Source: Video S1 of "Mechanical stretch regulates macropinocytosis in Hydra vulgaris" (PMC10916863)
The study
The authors image the ectoderm of the freshwater polyp Hydra live, follow actin-rich, ring-shaped structures at the apical membrane of its epithelial cells, and test whether tissue mechanics affect them.

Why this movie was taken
It is part of the basic description of the rings, without drug treatment. Head and foot were amputated and the body column threaded on a nylon filament to limit movement. Ectodermal cells express LifeAct-GFP (actin), which also labels basal myonemes and apical cell junctions. Part A shows LifeAct-GFP alone; part B shows LifeAct-GFP (white) with fluorescent dextran (magenta; pHrodo Red dextran, 10,000 MW) added to the medium just before imaging. Frames are maximum projections of 10-50 µm spinning disk confocal stacks, registered to correct drift, so black edges can appear. The file opens with a title card; the parts appear to play one after the other. Clock hh:mm:ss, 00:16:48 in the last frame; scale bar there 20 µm. The exact frame interval is not given.

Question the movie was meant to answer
How do the actin rings behave over time, and what, if any, is the relation between them and the dextran in the medium?

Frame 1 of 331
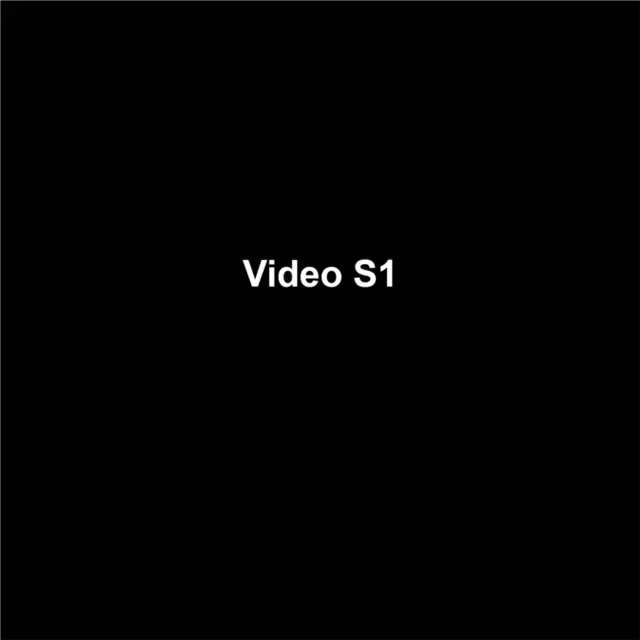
The outer epithelium of Hydra is a single layer of epitheliomuscular cells that serves as both skin and muscle. Each cell faces the water with an apical membrane backed by cortical actin, is sealed to its neighbours by actin-lined apical (septate) junctions, and at its base carries contractile myonemes that, in the ectoderm, run along the body axis. Because myoneme contraction and fluid pressure in the gut cavity constantly stretch and relax this sheet, the apical membrane must cope with changing area and tension.

LifeAct-GFP reports filamentous actin in all these places, so in a projection the apical rings will overlie junctions and deeper myonemes. In other cells, apical actin rings can mark ruffles closing into macropinocytic cups, phagocytic cups, wound-closure rings or extruding neighbours. These differ in lifetime, in whether the ring closes, and in whether fluid is taken in. The dextran tests this last point: if rings enclose medium, dextran should appear inside them and persist as vesicles after closure. Since pHrodo brightens with acidification, its signal may lag behind enclosure.

The movie so far shows only its title card, so no tissue is visible and the starting state of the rings cannot yet be judged.

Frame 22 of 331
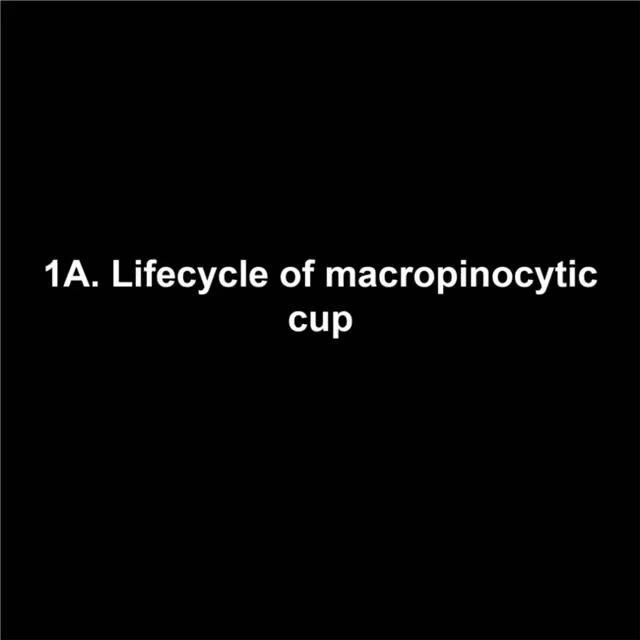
No epithelium is visible yet, so the ectodermal cells have given no evidence in this interval. The card names part A the lifecycle of a macropinocytic cup, which is the authors' interpretation of the actin rings. Part A shows actin alone, so it can test the ring's dynamics but cannot show fluid uptake.

In Dictyostelium and macrophages, a macropinocytic cup begins as a membrane patch rich in active Ras and PIP3. Rac and Arp2/3 drive branched actin growth around its edge, raising a rim that widens, then narrows and seals, usually within a few minutes. If Hydra cells do the same, a LifeAct-GFP ring should arise within one cell's apical surface, inside its junctional outline, expand, then shrink to a point and lose its actin. A ring that follows the junctions and squeezes out a whole cell would instead favour extrusion.

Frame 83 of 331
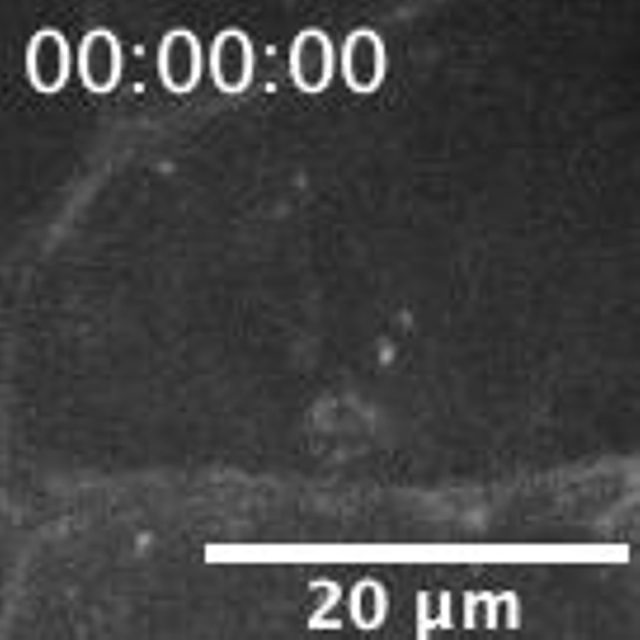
At time zero, one ectodermal cell already carries a faint actin structure within its apical territory. LifeAct-GFP outlines what are probably the cell's junctions as broad, dim bands. Just inside one of them lies a patchy, incomplete ring about 3 µm across, with a darker centre. Because it is far smaller than the cell and sits inside its border, it fits an actin rim built by this cell better than extrusion of a whole epithelial neighbour. A small cell embedded in the epithelial cell, such as a nematocyte, could also give a small ring and is not yet excluded.

The uneven rim suggests actin is either still assembling or already being dismantled; one time point cannot say which. Several brighter puncta, about 1 µm or less, dot the same surface. They could be actin in microvillus-like protrusions, endocytic patches or nascent or collapsed cups. Apart from the ring and puncta, the apical surface is dim, so a new or growing ring should stand out.

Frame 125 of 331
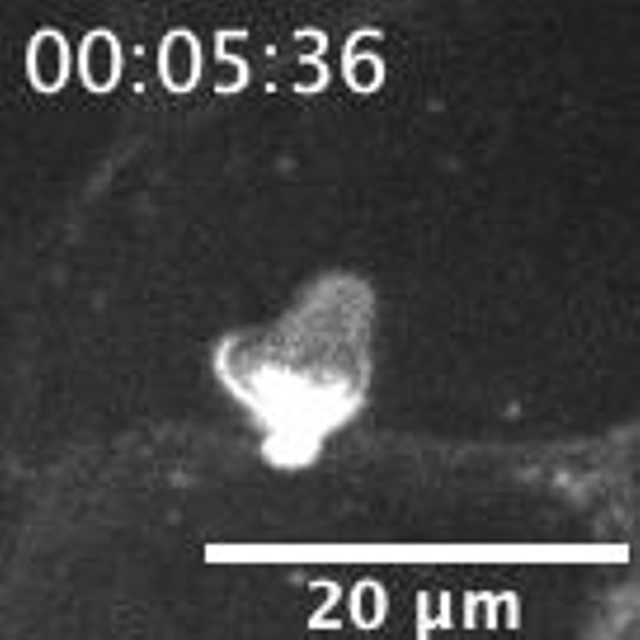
The ectodermal cell has built, widened and collapsed a large actin ring within about five and a half minutes, as expected of a macropinocytic cup. The faint ring stayed small for the first minute, then reached about 10 µm by 1:52 and 12-13 µm by 2:40. LifeAct-GFP brightened sharply as it grew, so the rim was gaining actin, probably through Arp2/3-driven branching at an outward-moving edge. Growth then stalled and the rim flattened and stayed weakest where it met the cell border, suggesting that the junction limits its spread.

The rim thickened well before the cup narrowed, from about 1 µm at 2:08 to 1.5 µm at 2:40 and 2.5 µm at 4:48, and the ring began to shrink from about 3:20. Thin actin lines showed inside from about 3:04, perhaps folds of the cup wall. By 5:36 the rim had collapsed off-centre into a dense mass near the junction, with a dimmer pouch beside it that may be the actin-coated, newly enclosed compartment. Myosin contraction or inward actin growth could drive this. The sequence makes the early ring a likely precursor and argues against extrusion or a resident nematocyte, but neither sealing nor fluid uptake is tested.

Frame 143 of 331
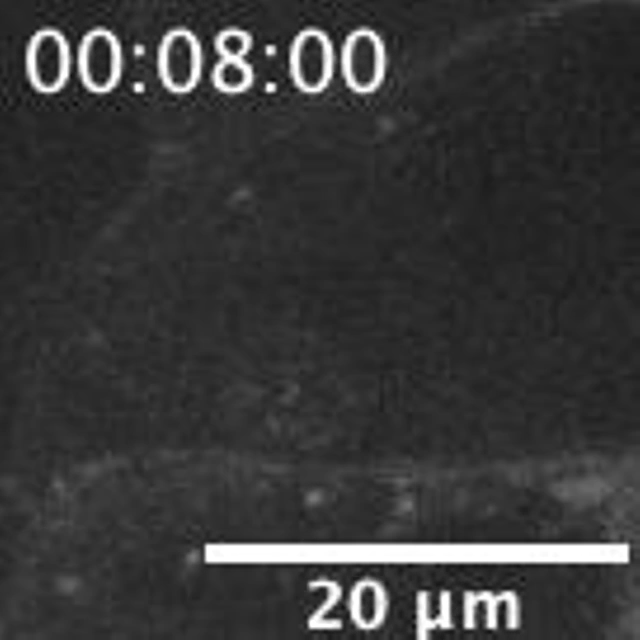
The cell now dismantles the cup's actin, finishing the cycle in about eight minutes and returning this patch of apical cortex to its dim resting state. The order is informative: the broad pouch loses LifeAct-GFP first, leaving a faint outline and part of the rim at 6:00, while dense actin persists as a rod about 4 µm long beside the junction. That core shrinks to a small curl by 6:48, a diffuse haze by 7:12 and almost nothing by 7:36.

The junction stays visible and in place, so bleaching or focus loss is unlikely; the filaments themselves are being lost. Probably Rac/Arp2/3 signalling shuts off and cofilin-type severing recycles the actin. In other macropinocytic cells, actin shedding frees the new vesicle for trafficking [PMC8590015].

Actin alone cannot distinguish a sealed vesicle from a cup that folded back without trapping fluid.

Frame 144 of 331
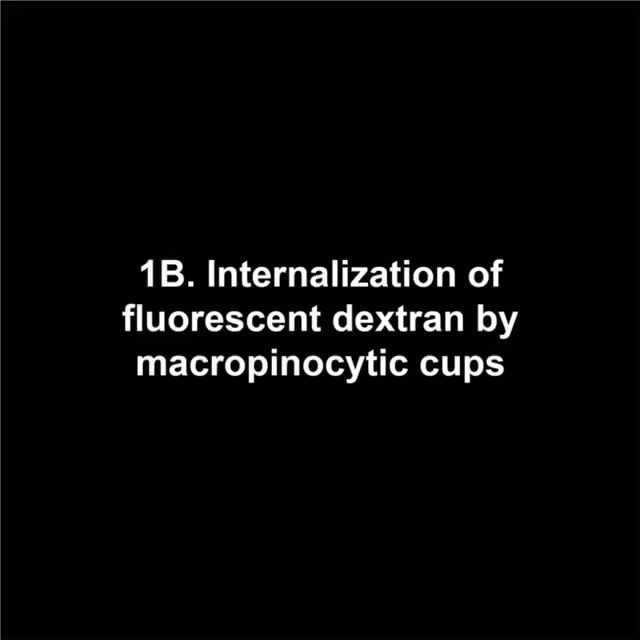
The ectodermal cell ends part A with its apical cortex back at rest. At 8:00 only faint specks of LifeAct-GFP remain where the cup collapsed, the junction still runs beside them, and no new ring has started there. The cup was therefore a transient structure, although this does not show whether it took in fluid.

The card now introduces part B, and its word "internalization" is the authors' conclusion; no tissue or dextran is visible yet. Dextran of 10,000 MW is only a few nanometres across, so small endocytic vesicles could also carry it, giving scattered puncta unrelated to rings. Uptake by cups predicts a micrometre-scale dextran compartment within a ring's footprint that persists after the rim closes and its actin is lost. A cup that folds back should leave none. Because pHrodo is dim at neutral pH, a strong signal would probably also report acidification, although dextran concentrated in or stuck to an open cup could mimic early uptake.

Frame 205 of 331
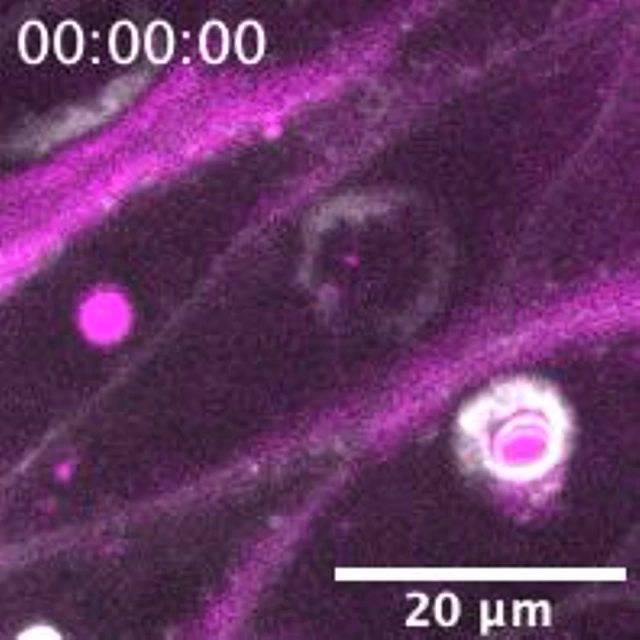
The ectoderm enters part B with what look like different stages of the cup cycle side by side, and dextran is already associated with some of them. One cell carries a faint, incomplete LifeAct-GFP ring about 10 µm wide. Its interior is no richer in dextran than the surrounding surface apart from a tiny punctum, so this ring does not concentrate dextran.

Nearby, a dense actin coat about 7 µm across surrounds a bright dextran core of 3-4 µm, as expected of a closing or newly closed cup. A third cell holds a smooth, dextran-bright sphere about 4 µm wide without an actin coat, which fits a macropinosome that has shed its actin. Both are still inferences from one time point: a nematocyte or dextran-binding debris could look similar.

Dextran also fills broad bands along cell borders, probably medium or surface-bound dye in the grooves between cells, so pHrodo signal alone does not prove uptake.

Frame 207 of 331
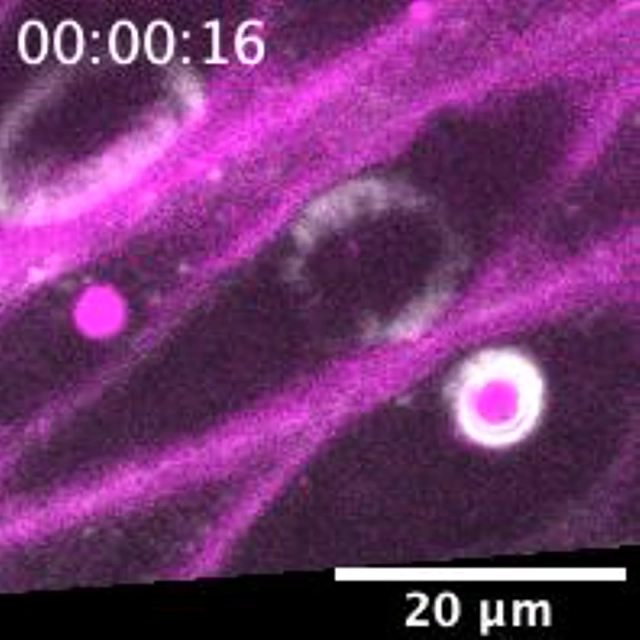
The ectoderm is running several cups at once, at different stages. The arc of LifeAct-GFP in the neighbouring cell proves to be part of an elongated ring about 14 µm long, brought into view by tissue movement. The faint ring has brightened and lengthened slightly to about 12 µm, mainly by gaining actin on the side facing the cell border. This fits continued rim assembly, although 16 seconds is short and its dim interior still concentrates no dextran.

The dense actin coat now forms a nearly even shell, about 6-7 µm across, around a round dextran core of about 3 µm. Its lopsided lobe and adjoining dextran patch are no longer evident, perhaps because the rim has drawn in around trapped fluid. However, the sheet also shifted and its structures moved closer together, so tilt or movement during the stack could have produced part of this rounding. Sealing therefore remains unproven. The uncoated dextran sphere is unchanged, as expected of a stable compartment.

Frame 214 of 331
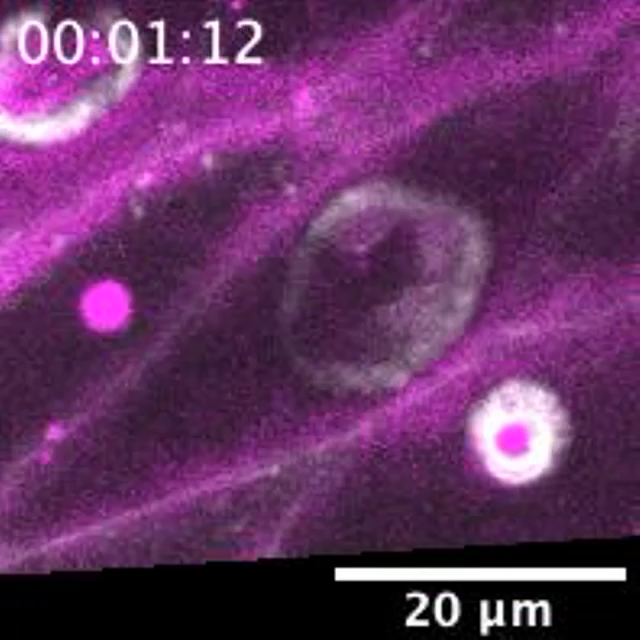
The ectodermal cell is widening its central cup and completing its rim. The patchy LifeAct-GFP ring grows from about 12 µm to 14-15 µm and becomes nearly continuous, without a lasting rise in brightness. Nearby structures spread apart by only a few percent, so tissue stretch probably explains little of this growth. A faint actin veil and slight dextran haze now lie inside the rim, perhaps a wall rising and folding over medium.

The neighbouring cup looks further along: its rim thickens into a bright band while dextran appears in its formerly dark interior, first beside the rim. Dextran-rich medium may be collecting under the rim, although tissue tilt could alter this overlap and part of the cup is out of view.

In the dense shell, the dextran core shrinks from about 3 to 2 µm, unlike the stable uncoated sphere. This suggests an opening still constricting or fluid being squeezed, or thickening actin masking dextran; my "newly closed" reading is therefore less secure.

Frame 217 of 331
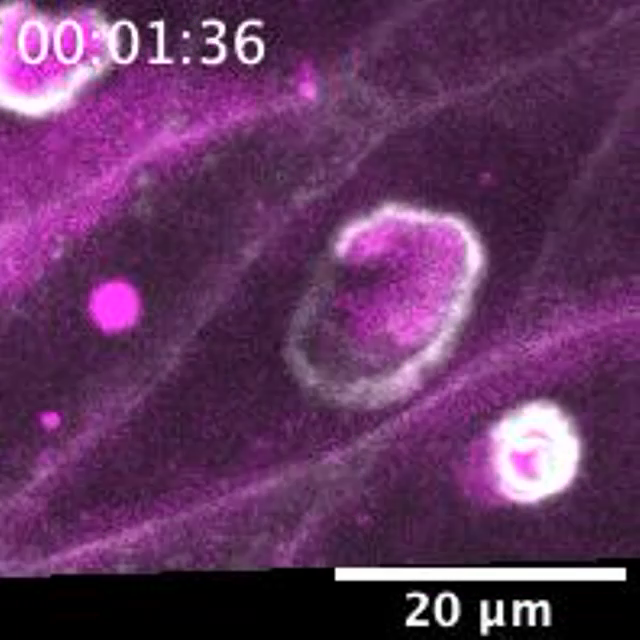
The central cup switches from widening to deepening and filling. Its outline stays about 14-15 µm long, but the LifeAct-GFP rim sharpens and brightens along the side facing the cell border, ending in an inward hook, while the opposite side stays faint. Dextran appears first just inside this strengthening rim, then spreads as two patches that merge across much of the interior. The grooves between cells dim meanwhile, so this is not a general rise in dye. Probably the actin-rich wall is rising and arching inward, holding a deeper pocket of medium beneath it. Dextran binding to folded membrane, or early acidification in the confined space, could add signal; the uneven rim suggests the cup is still open.

In the dense shell, the core becomes smaller and irregular as actin crosses it, and a dextran patch re-emerges alongside. My earlier reading of a round, newly closed vesicle now looks less likely than a constricting rim over an off-centre pouch. The uncoated sphere remains stable.

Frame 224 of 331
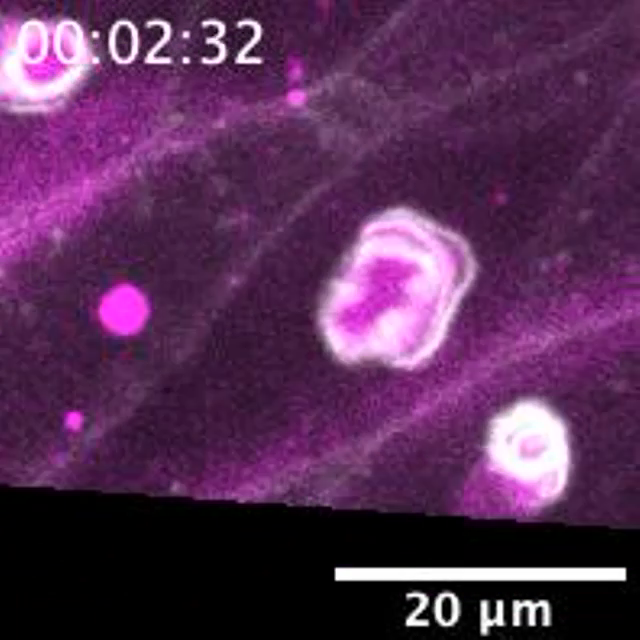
The central cup has moved from filling to constriction. Its outline shrinks steadily from about 15 to 12 µm, mostly as the formerly faint side draws in. The distance between the uncoated dextran sphere and the dense shell shortens by only about 4%, so tissue recoil cannot explain most of this. By 2:08 LifeAct-GFP is strong all round and dextran fills the interior. Actin then thickens inward, narrowing the dextran region to an irregular slit. Facing the cell border, a thin outer actin line separates from a brighter inner band, probably the cup wall and a lip curling over the medium. Actin polymerisation at the lip, myosin contraction or both could drive this; closure is not yet visible.

In the dense shell, the core fades to a small, dim spot while the adjoining dextran pouch persists and an actin loop extends along it. This resembles the off-centre collapse in part A and favours the core being a narrowing opening, with the pouch probably holding the trapped fluid.

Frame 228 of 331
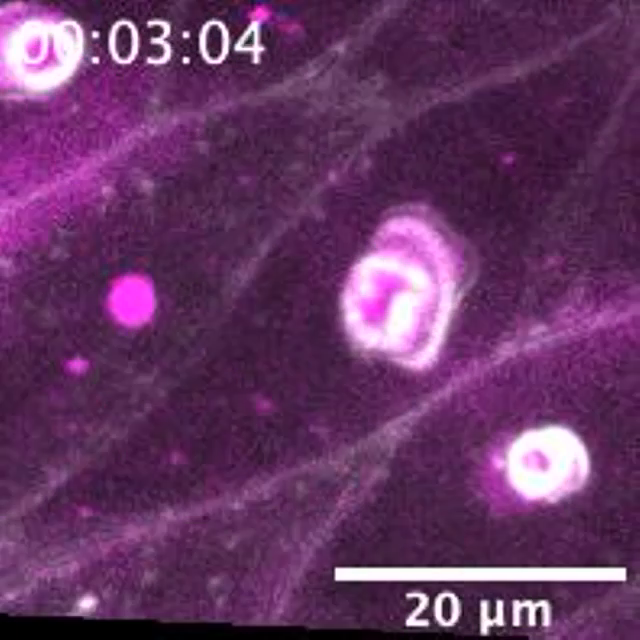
The central cup is closing off-centre: its lip contracts away from the nearby cell border, leaving a pouch behind. In 32 seconds, the irregular inner LifeAct-GFP band gathers into a ring 6-7 µm across, and the dextran slit shortens from about 6 to 4 µm as an actin tongue pushes into it. Beside it, a dextran-containing crescent remains within dimmer actin, whose outermost line fades. This supports the earlier reading of lip and wall; probably the lip keeps assembling or contracting while the wall begins losing actin. The sheet lengthens by about 4% between the uncoated sphere and dense shell, so passive recoil cannot explain the narrowing.

The neighbouring cup also tightens into a thick ring with a small dextran centre. The dense shell rounds up but keeps a core of 1-2 µm, so complete sealing is not shown. Its adjoining pouch looks smaller and dimmer, through fluid loss, tilt or overlap; whether it becomes a vesicle remains open.

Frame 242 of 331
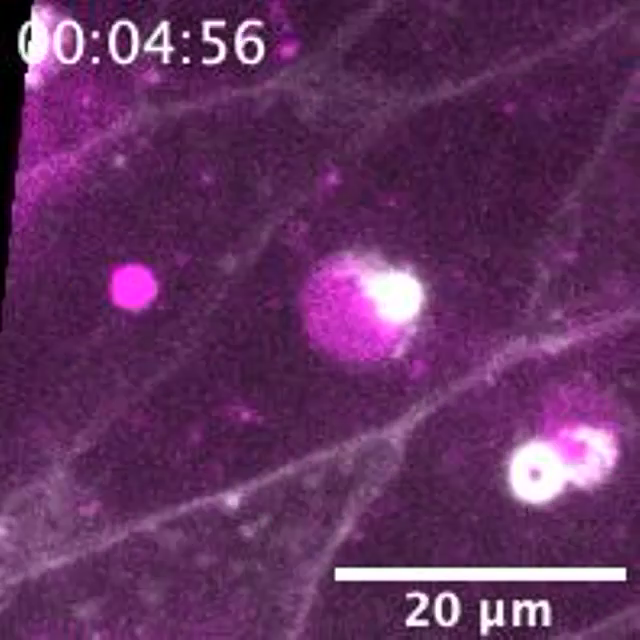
The central cup narrows its mouth to an actin plug and keeps a large dextran pouch beneath it, the clearest evidence so far that a ring captures medium. The lip contracts steadily from 6-7 to about 4 µm; its dextran-filled hole is a pinpoint by 4:16 and unresolved by 4:56. Meanwhile, the outer wall loses most of its LifeAct-GFP and the pouch rounds into a body about 8 µm wide. Wall disassembly probably lets membrane tension and trapped fluid round the compartment while lip actin completes closure. Dense actin could still hide a pore, so membrane fission is unproven.

The pouch now lies on the side of the plug away from the cell border, correcting my earlier picture of a crescent simply left behind on the border side: mouth and deeper pouch shift relative to each other.

The dense shell similarly constricts to about 4 µm, with a hole under 1 µm, and separates from an actin-edged dextran pouch. The stable uncoated sphere is smaller and brighter than the new pouch, perhaps because older vesicles concentrate and acidify.

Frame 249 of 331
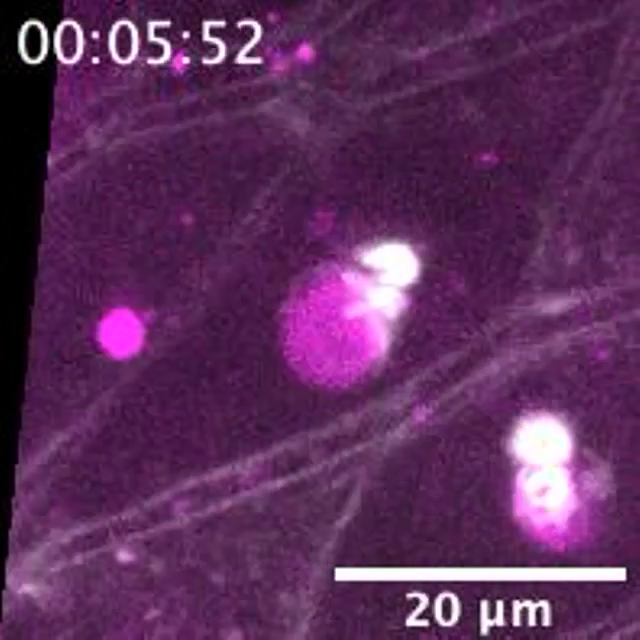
The central cell has reached a plateau: for 48 seconds its pouch keeps dextran and stays about 8 µm wide beneath a compact, 4 µm actin plug with no visible hole. After such rapid constriction, this suggests the mouth is sealed, or at least too narrow to drain the pouch, while plug actin has yet to disassemble. The smaller uncoated sphere also holds steady.

In the neighbouring territory, actin from the pouch gathers into a body that converges on the dense shell, leaving a dimmer dextran compartment with only a faint actin edge. The separation I noted earlier did not last; this may be lip and wall actin consolidating, or two cups overlapping.

At 5:52 the sheet suddenly shifts, probably through a myoneme contraction. Junctions appear doubled by 1-2 µm because tissue moved during the stack, so the apparent splitting of the central plug and the plug-pouch rearrangements are not evidence of actin breaking apart. Both dextran pouches remain afterwards, arguing against material loosely resting on the surface.

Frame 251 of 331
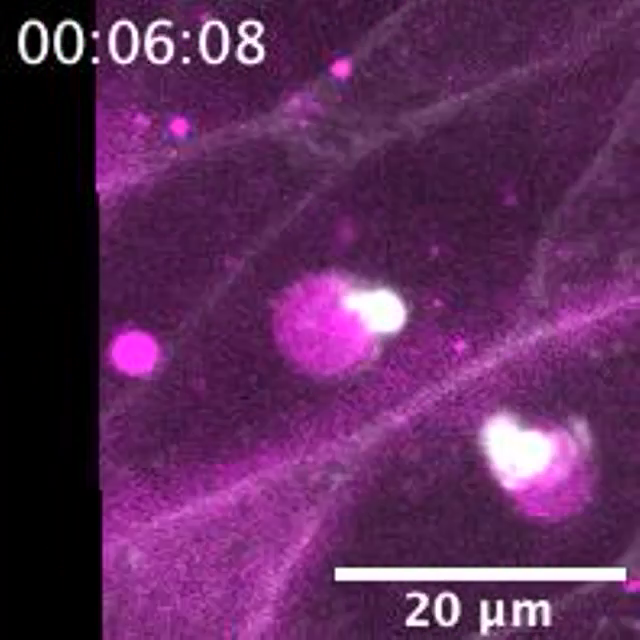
The ectodermal sheet shortens after its sudden shift, while both cups keep their dextran, so the pouches withstand tissue movement. By 6:00 the doubled junctions have become single again and the central actin has returned to one plug, confirming that the apparent splitting came from movement during the stack. The pouch, about 7 µm wide, and the uncoated sphere change little.

Between 6:00 and 6:08, the distances from the sphere to both cups shorten by about 8%, probably through further myoneme contraction, though tilt could contribute. Meanwhile, a dextran haze spreads along the cell border and over the adjoining surface. Contracting cells may bulge and deepen the grooves, gathering more medium there, or the stack may now include more medium; this is not evidence of uptake.

In the neighbouring territory, actin that overlay the dextran moves to one side, revealing a pouch about 6 µm wide. This resembles the central plug-and-pouch and weakens my earlier suggestion of fluid loss, but sealing remains unproven.

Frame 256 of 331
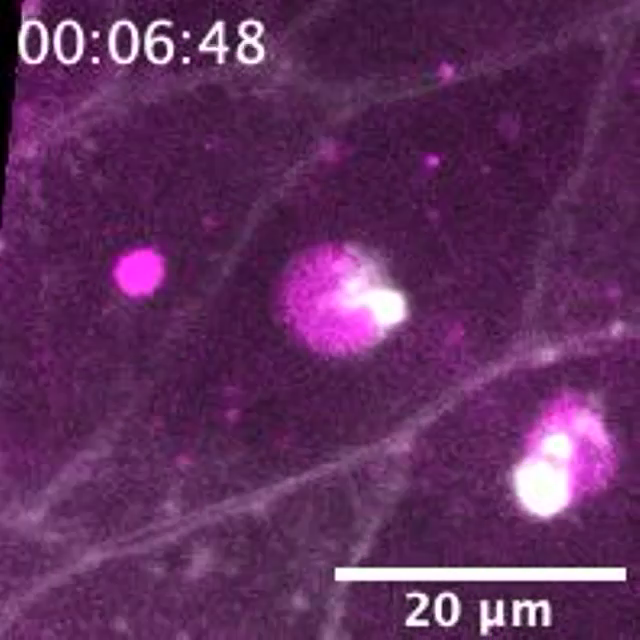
The sheet relaxes again and tilts, yet the cells keep their dextran, so the pouches are now clearly separable from dye lying on the tissue. Between 6:16 and 6:24 the haze along the cell borders vanishes, while both pouches and the uncoated sphere stay bright; this supports excess medium in grooves or in the stack as the source of the haze. The sphere and the neighbouring pouch move apart by about 7%, largely undoing the earlier contraction.

In the same step, both pouches swing in the same direction relative to their actin plugs, by about 4 µm in the neighbour and less in the centre. This is probably tilt or shear: plugs anchored near the apical surface, pouches hanging deeper.

The neighbour's actin then resolves into a compact plug and a smaller spot over its pouch, and a faint veil spreads from the central plug. Either could be early disassembly or just the new viewing angle. Membrane fission is still unproven.

